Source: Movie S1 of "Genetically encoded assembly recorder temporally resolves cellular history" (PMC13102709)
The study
The authors computationally design two-subunit proteins intended to assemble inside living cells (the system is called GEMINI), and test whether such assemblies can serve as an intracellular memory of a cell's history that is read out later by imaging.

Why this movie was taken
It is part of the basic characterisation of the system in culture. The cells are a clonal HEK293T line carrying the untagged (blank) subunits and a HaloTag-fused (timestamp) subunit, with expression switched on by doxycycline. Live time-lapse, wide-field microscopy at 37 °C and 5% CO2. One panel: a grey image, apparently transmitted light, shows the cells; red fluorescence is overlaid. Red most likely reports the labelled GEMINI subunit, but the dye is not stated for this movie. The file opens with a title card. A clock in minutes is printed at top left and reads 5270 min in the last frame; whether zero is the moment of doxycycline addition is not stated. Scale bar 100 µm.

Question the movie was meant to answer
How does the red signal in the cells, and the culture itself, change over time, and how similar is this from cell to cell?

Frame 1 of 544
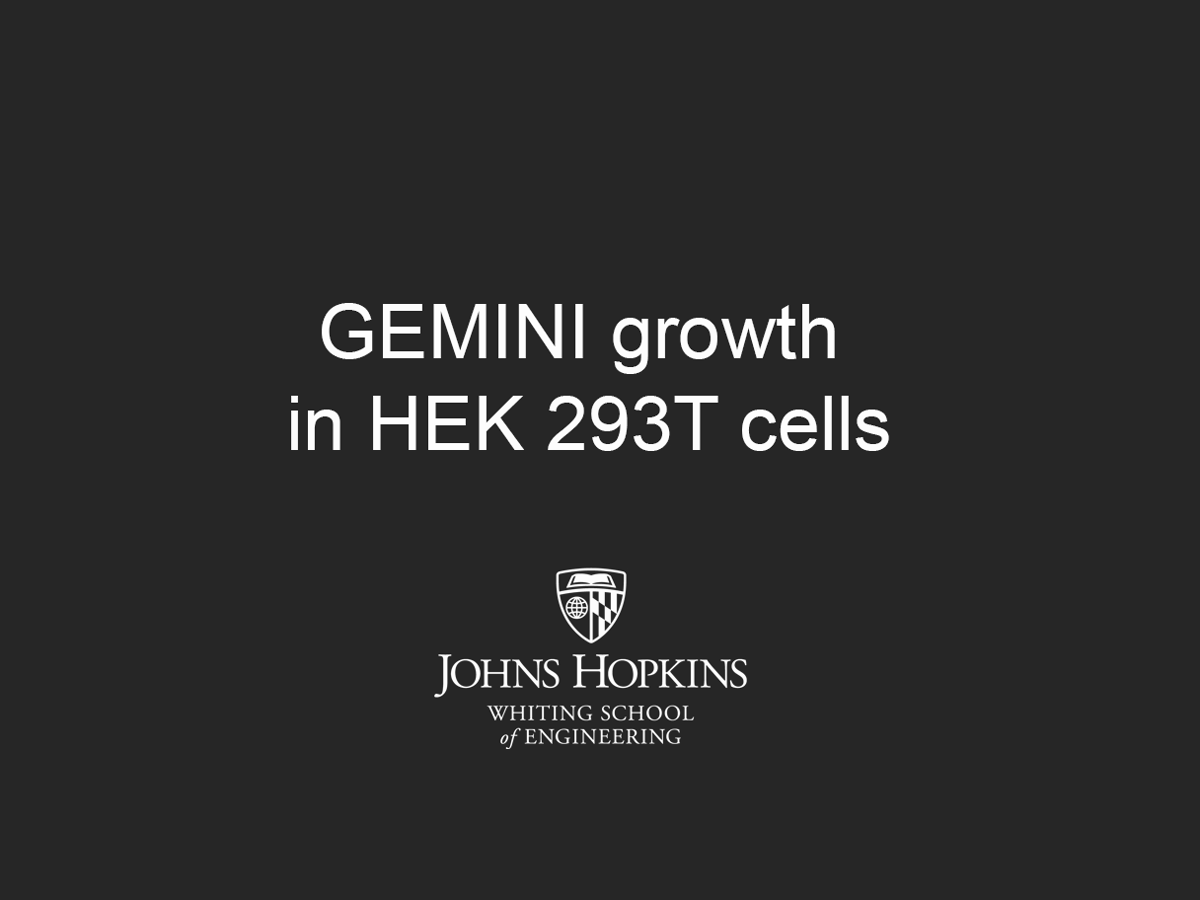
The system is a clonal HEK293T culture, adherent human kidney-derived cells, engineered to build a protein structure inside themselves. Doxycycline binds the Tet transactivator and switches on the GEMINI genes; ribosomes then make two kinds of designed subunit, most of them blank and some carrying HaloTag, which bonds covalently to a dye-bearing ligand. Soluble subunits should first spread diffusely. Once their concentration passes a threshold, they could nucleate an assembly that grows by capturing newly made subunits at its surface, so that material added later lies further out. That ordering is what would let an assembly keep a record of the cell's history.

The red signal, probably labelled subunit, can therefore report both expression, as diffuse brightening, and assembly, as concentration into discrete bodies. Over more than three and a half days the cells should also divide several times, diluting soluble protein and forcing each assembly to pass to one daughter or the other. Clonality removes most genetic differences, but timing of induction and nucleation could still vary between cells.

No cells are visible yet: the frame is a title card. Its words "GEMINI growth" state the authors' interpretation, and the starting state of the culture remains unknown.

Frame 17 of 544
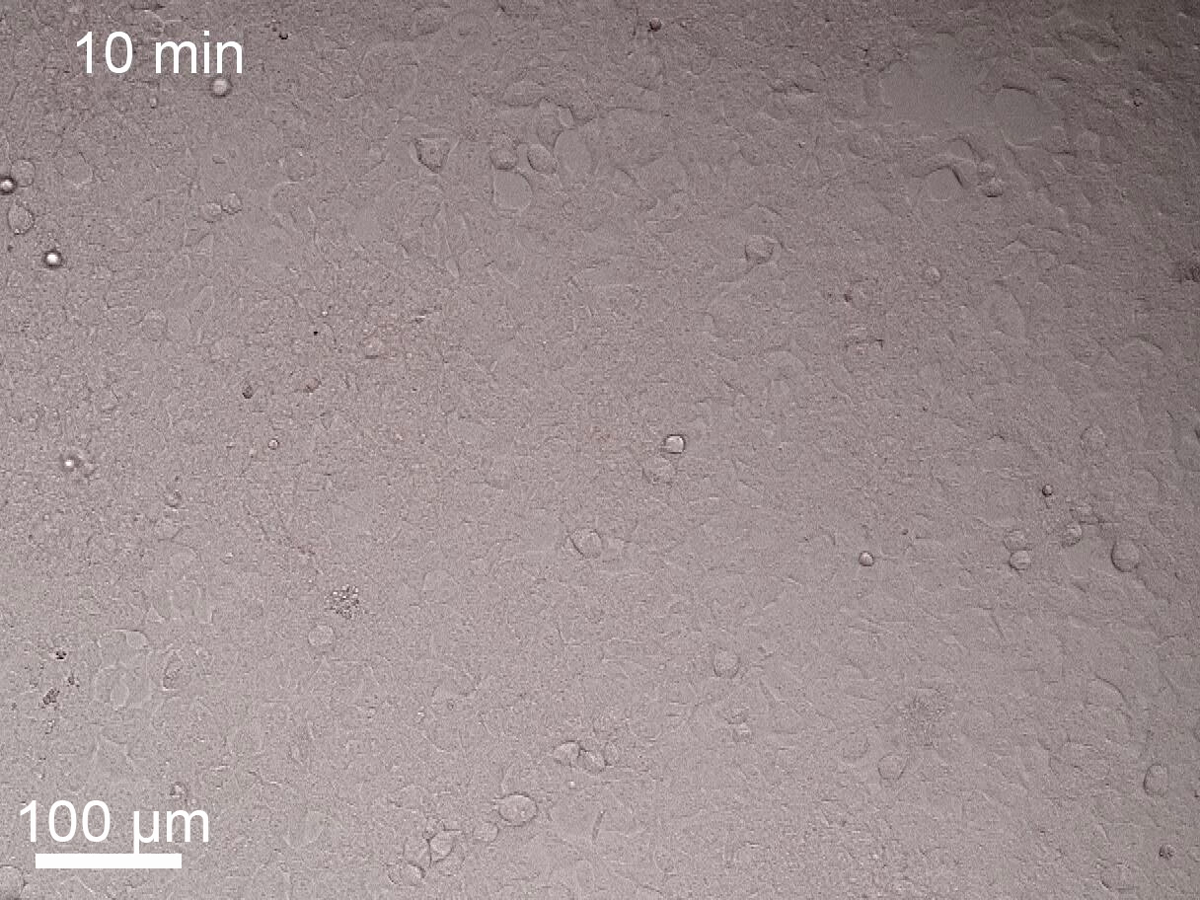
The HEK293T cells enter the recording as a nearly confluent monolayer with no visible GEMINI assemblies. At 10 min most cells lie flat and pressed against their neighbours, so their outlines are faint, and only a few cell-free gaps remain. Scattered cells have rounded up above the sheet. Some are probably in mitosis, when cells loosen their adhesions and stiffen their cortex, while the small, dark or fragmented bodies are more likely dying cells and debris.

The labelled subunit forms no discrete bodies inside cells. Its weak, even cast over the whole field cannot be told from background, and the few faint specks are not clearly intracellular. If doxycycline was added near time zero, this is expected: transcription, translation and HaloTag labelling must come before subunits reach a nucleating concentration. Low expression or dispersed subunits would look the same.

Such crowding may allow fewer divisions than I suggested earlier, although HEK293T cells often keep dividing and pile up.

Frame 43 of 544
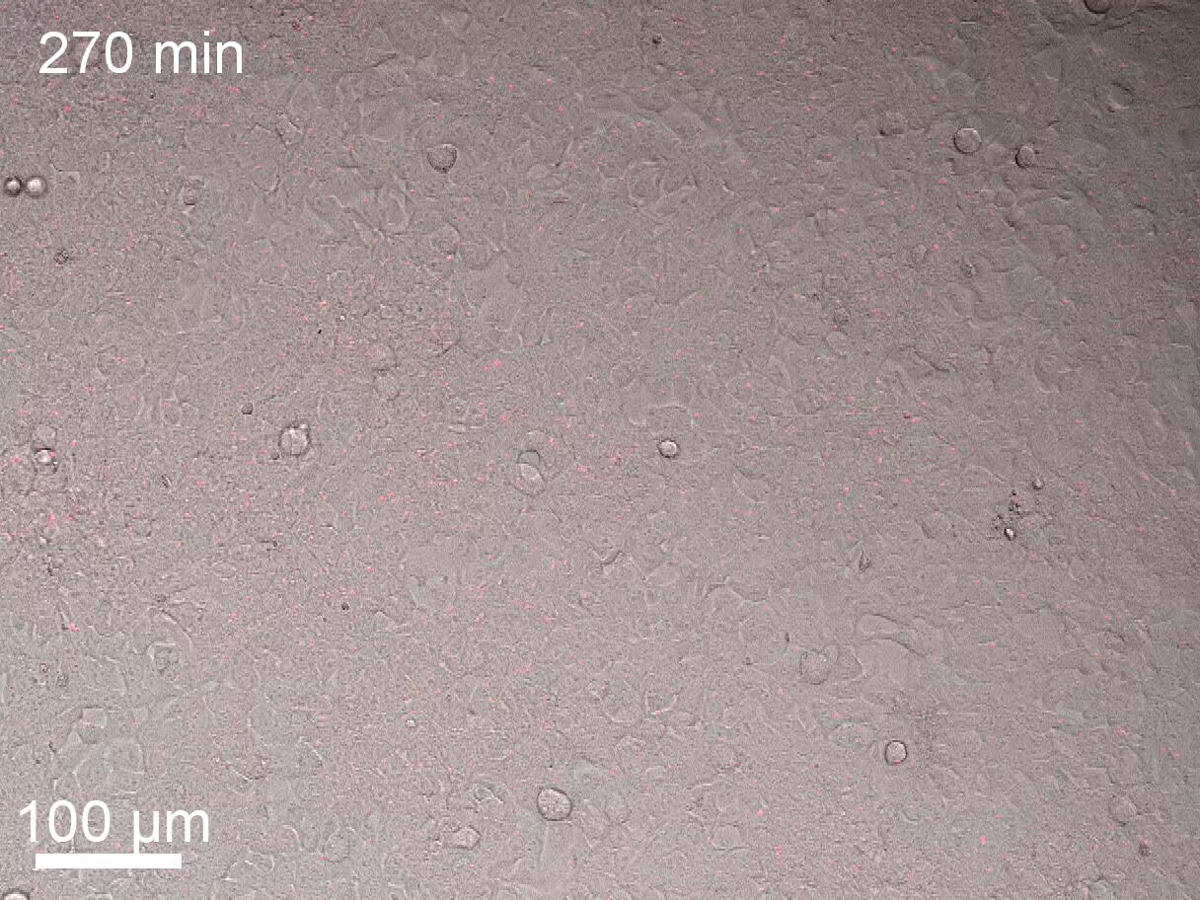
The cells have probably crossed the concentration at which GEMINI subunits nucleate, because labelled protein now sits in small, discrete puncta across most of the monolayer. Signal first rose faintly in a few patches of neighbouring cells between about 60 and 140 min. Distinct puncta followed by about 180–230 min and are widespread at 270 min, though still uneven. A lag of a few hours fits transcription, translation and subunit build-up if doxycycline was added near time zero. Outside those patches, cells show little diffuse brightening beforehand, so the soluble pool probably stays below detection while assemblies concentrate the label. Dye trapped in endosomes, or nonspecific aggregation, could also make puncta this small; sustained growth of single bodies would argue against endosomes.

The early patches may be related neighbours that induced sooner, or thicker cell layers; the densest was already marginally brighter at the start, so thickness or autofluorescence probably contributes. Meanwhile, most rounded cells come and go within an hour or so, consistent with continuing mitosis, and a few fragment. One small, refractile round cell in mid-sheet stays round from the first image, before any assembly is visible, so assembly load cannot have rounded it.

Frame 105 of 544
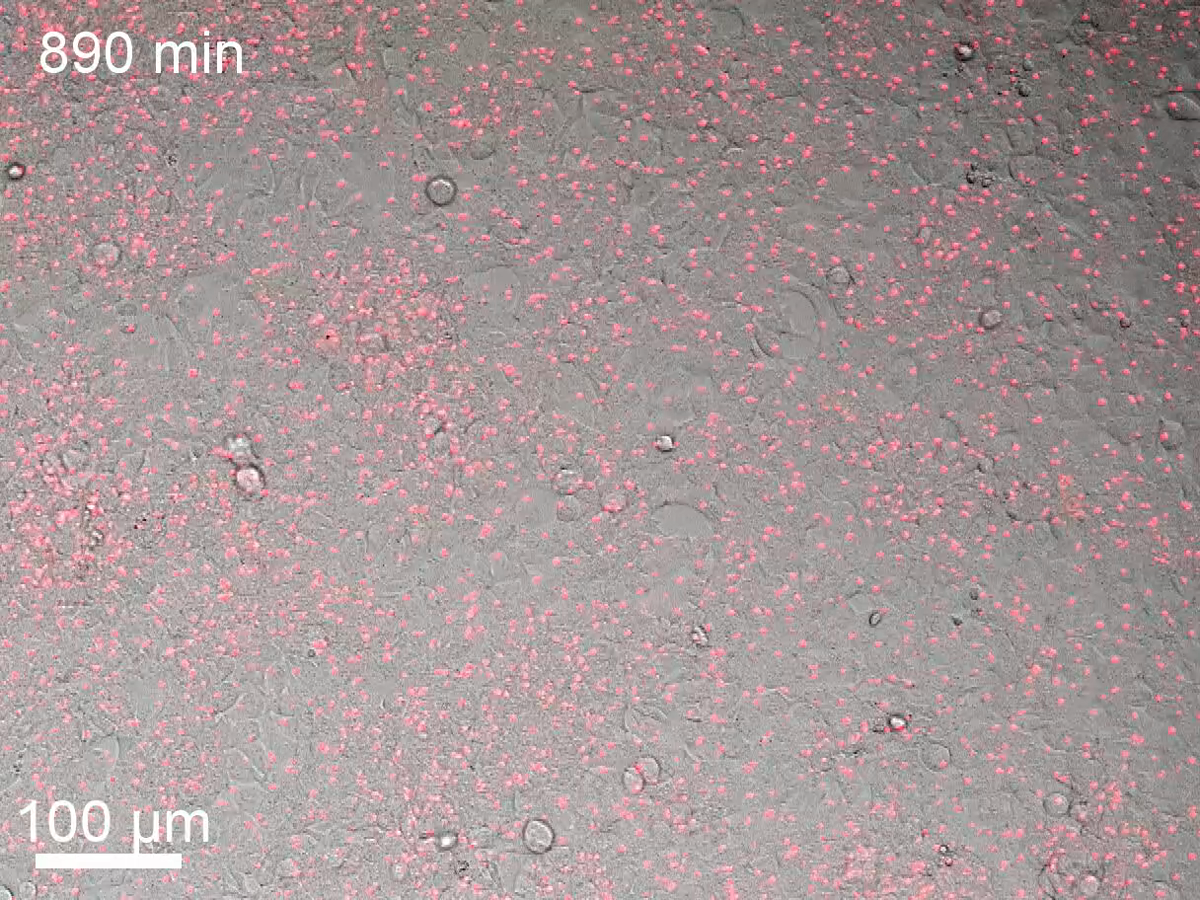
The GEMINI assemblies are probably moving from nucleation to growth. Detectable puncta multiply steeply until about 400–580 min and then more slowly, by roughly a fifth to 890 min, while their integrated label rises by more than half. They look a few micrometres across by 890 min, but measured widths barely change and sit near the blur limit, so growth shows as brightness more than as width. A likely explanation is that ongoing translation supplies subunits while existing assemblies capture them, holding the soluble pool below the level needed for much new nucleation. Such feedback would favour a few growing bodies per cell. Fusion of smaller assemblies could contribute, but individual puncta cannot be followed here. The fading background haze may reflect display rescaling, so it does not establish soluble-pool depletion.

Sustained growth makes endosomal dye less likely, but does not exclude nonspecific aggregation. Puncta look similar in width yet differ clearly in brightness, so the amount assembled probably varies between bodies; early patches remain densest, either from crowding or more nuclei per cell.

The monolayer stays largely intact. One rounded cell persists for hours, and the spread neighbour beside it becomes rough and rounded by about 670 min, making a pair. Since that neighbour's outline was there beforehand, division is unlikely.

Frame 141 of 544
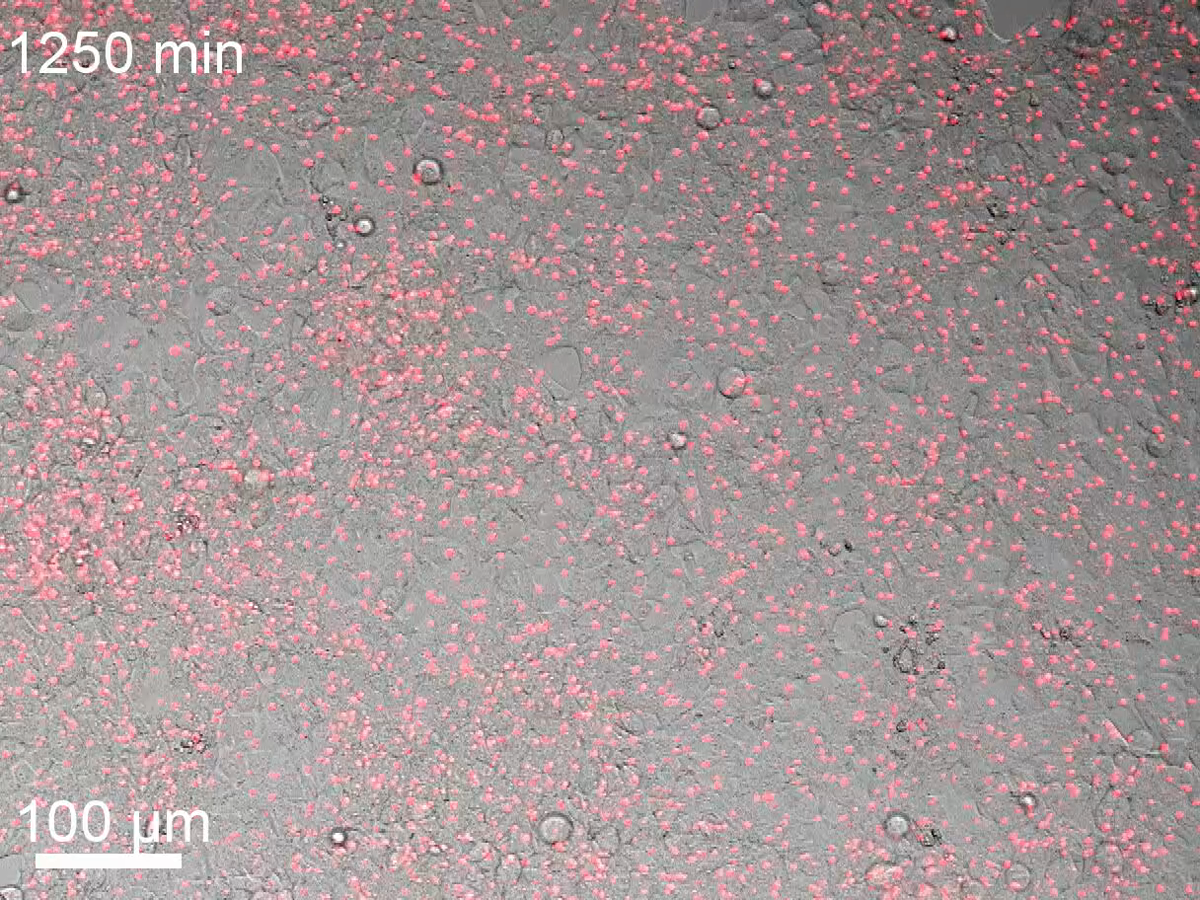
The GEMINI assemblies are still growing, but mainly by enlarging: puncta become somewhat bigger and brighter through 1250 min, with no obvious wave of small new ones. This supports existing bodies capturing most newly made subunits. Their width now changes slowly, yet synthesis need not have slowed, because a steady supply added to a compact body widens it less and less as its volume rises. Puncta remain fairly similar in size across the monolayer, and the early patches remain densest. Cell borders are too faint to count bodies per cell or their inheritance.

Scattered cells die: one breaks into dark, beaded fragments between about 1070 and 1190 min, resembling apoptosis, and other fragment clusters appear. Crowding, assembly load or imaging stress could contribute; without an uninduced control, none can be blamed. At least one cell stays rounded throughout these six hours, too long for ordinary mitosis, so it may be arrested or poorly attached. A small gap also opens at the sheet's upper margin, perhaps through local retraction.

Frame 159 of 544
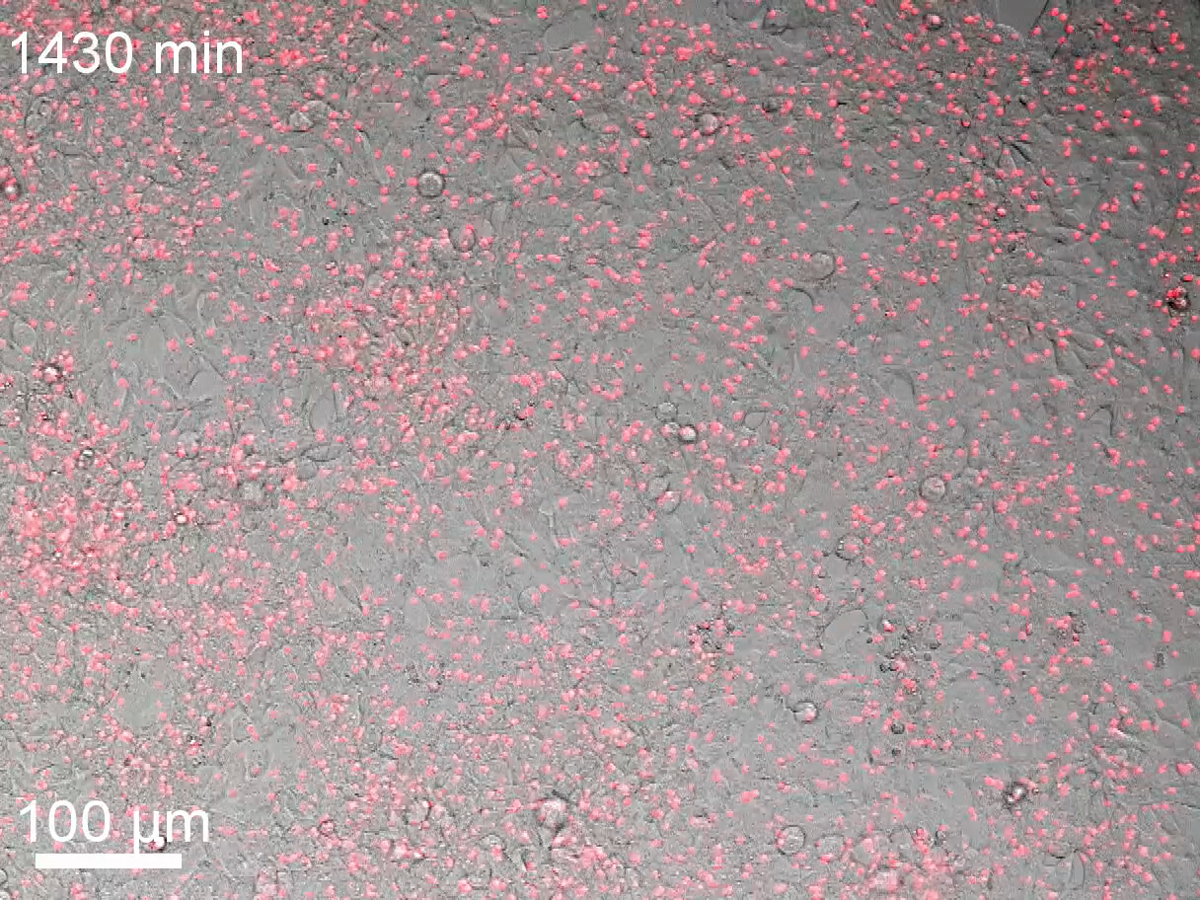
The GEMINI assemblies appear to remain in slow growth. Between 1250 and 1430 min, puncta stay discrete, enlarge little if at all, and remain similar in size across the monolayer. No wave of small new puncta appears, so existing bodies probably still take up most new subunits. Three hours is too short to distinguish continued slow enlargement from a plateau, because even a substantial gain in volume would widen a compact body only slightly. Many puncta now also reach the top of the displayed range, so brightness can no longer report further uptake, and differences in content between bodies are compressed.

The monolayer is more mobile than the stable puncta pattern suggests. Small, smooth, puncta-free openings close in one place and appear in another, consistent with neighbours spreading and retracting. The older opening at the sheet's upper margin has not widened and looks smaller, so the retraction I proposed seems local and reversible, although a second one opens farther along the same margin from about 1270 min. Cell fragments on the far side of the sheet become sparser, perhaps through drifting or engulfment by neighbours. Other rounded cells come and go, but one near the upper dense patch remains round throughout, again too long for ordinary mitosis.

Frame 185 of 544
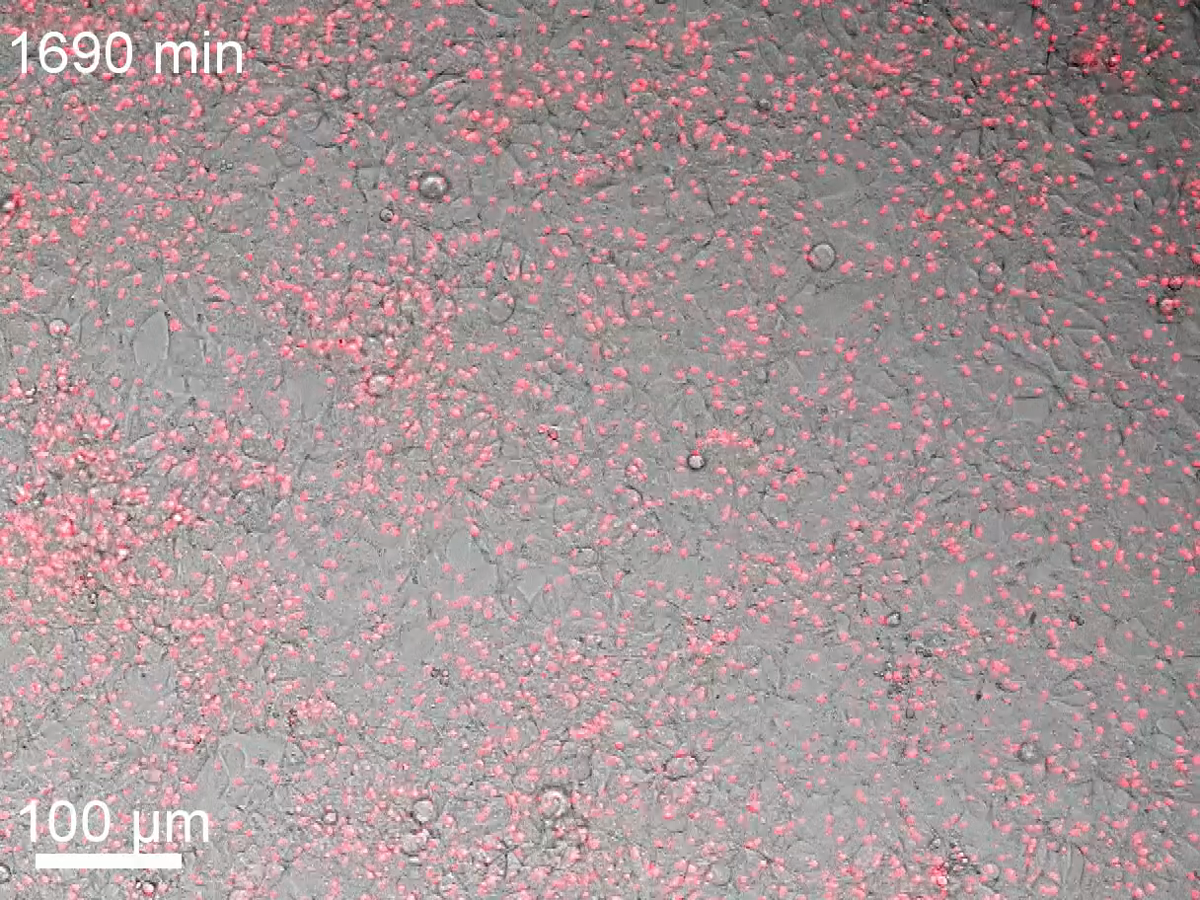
The GEMINI assemblies persist as discrete bodies with little visible change in size from 1430 to 1690 min, and no wave of small new ones appears. This still fits either slow capture of new subunits or a plateau.

The clearer change is in the sheet carrying them. Beside the dense patch at its edge, an opening widens until about 1520 min, then narrows steadily to a slit by 1690 min. Its smooth, curved rim suggests neighbours under tension that first pull apart, then spread back, probably by actin-driven protrusion or rim contraction. The openings at the upper margin also close, and puncta cluster close by from about 1560 min. Since the puncta there are not obviously larger, cells crowding together explain this better than a local burst of assembly. Puncta density therefore partly reports cell packing.

The long-rounded cell near the upper dense patch has now stayed round for about twenty hours, since roughly 500 min, and a small round body, perhaps a dying cell, has settled beside it since about 1470 min.

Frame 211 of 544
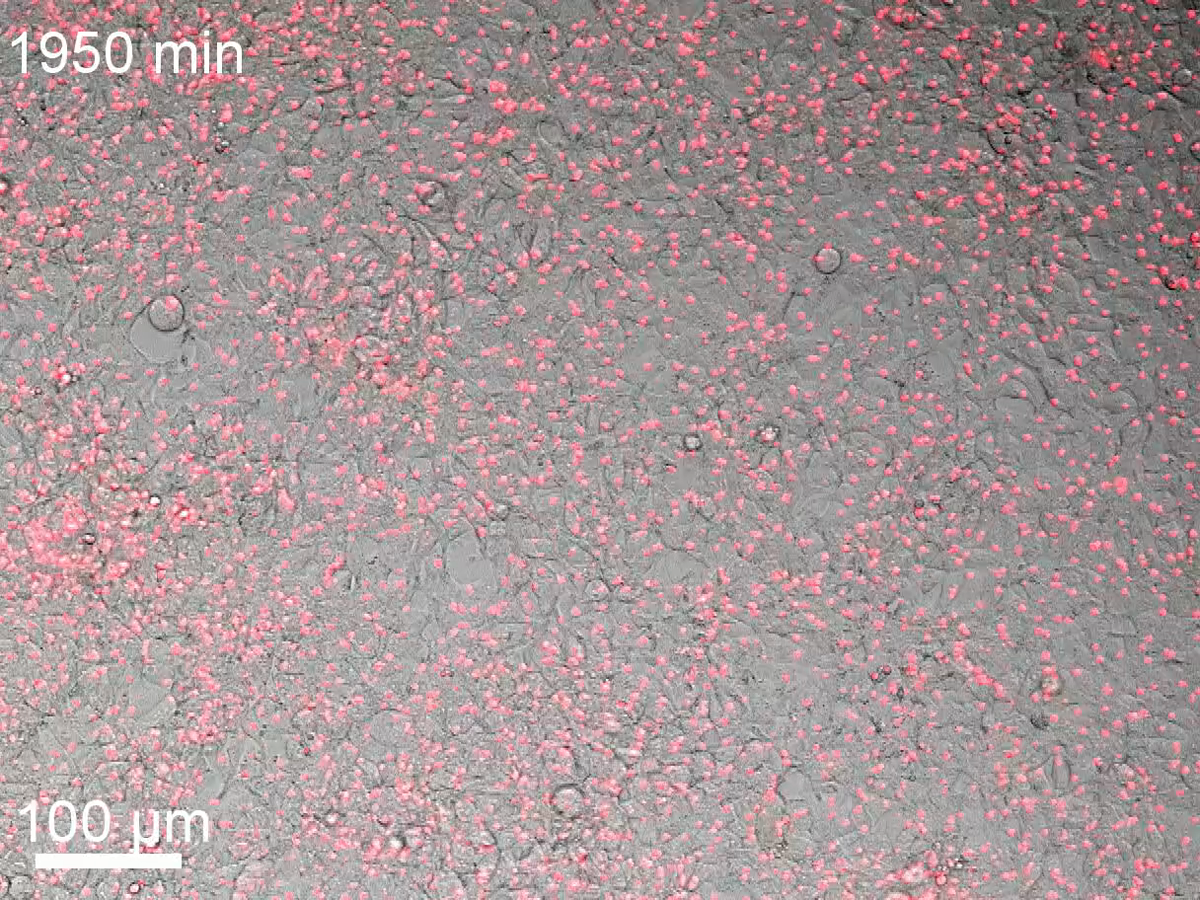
The GEMINI assemblies hold steady from 1690 to 1950 min: puncta keep a similar size across the monolayer, with no wave of small new ones. Slow surface capture and a plateau remain equally possible. Local puncta clusters shift and loosen, notably in the upper dense region, probably as their host cells move.

Several cells now stand out for failing to stay spread. The long-rounded cell near the upper dense patch keeps its smooth outline until 1910 min, more than twenty-three hours in all, then becomes irregular by 1950 min. Death after a prolonged arrest is one explanation; late division or reattachment could look similar. A second cell farther across the sheet stays round throughout these four hours and has done so since about 800 min. At the small opening near the dense patch on the sheet's edge, a label-bearing cell on the rim balls up at about 1810–1840 min and stays round. The space it had covered joins the opening, which is broadest at about 1840–1900 min and then narrows a little. Loss of that cell's adhesion therefore probably widened the gap. Assembly load, crowding or imaging stress could each contribute.

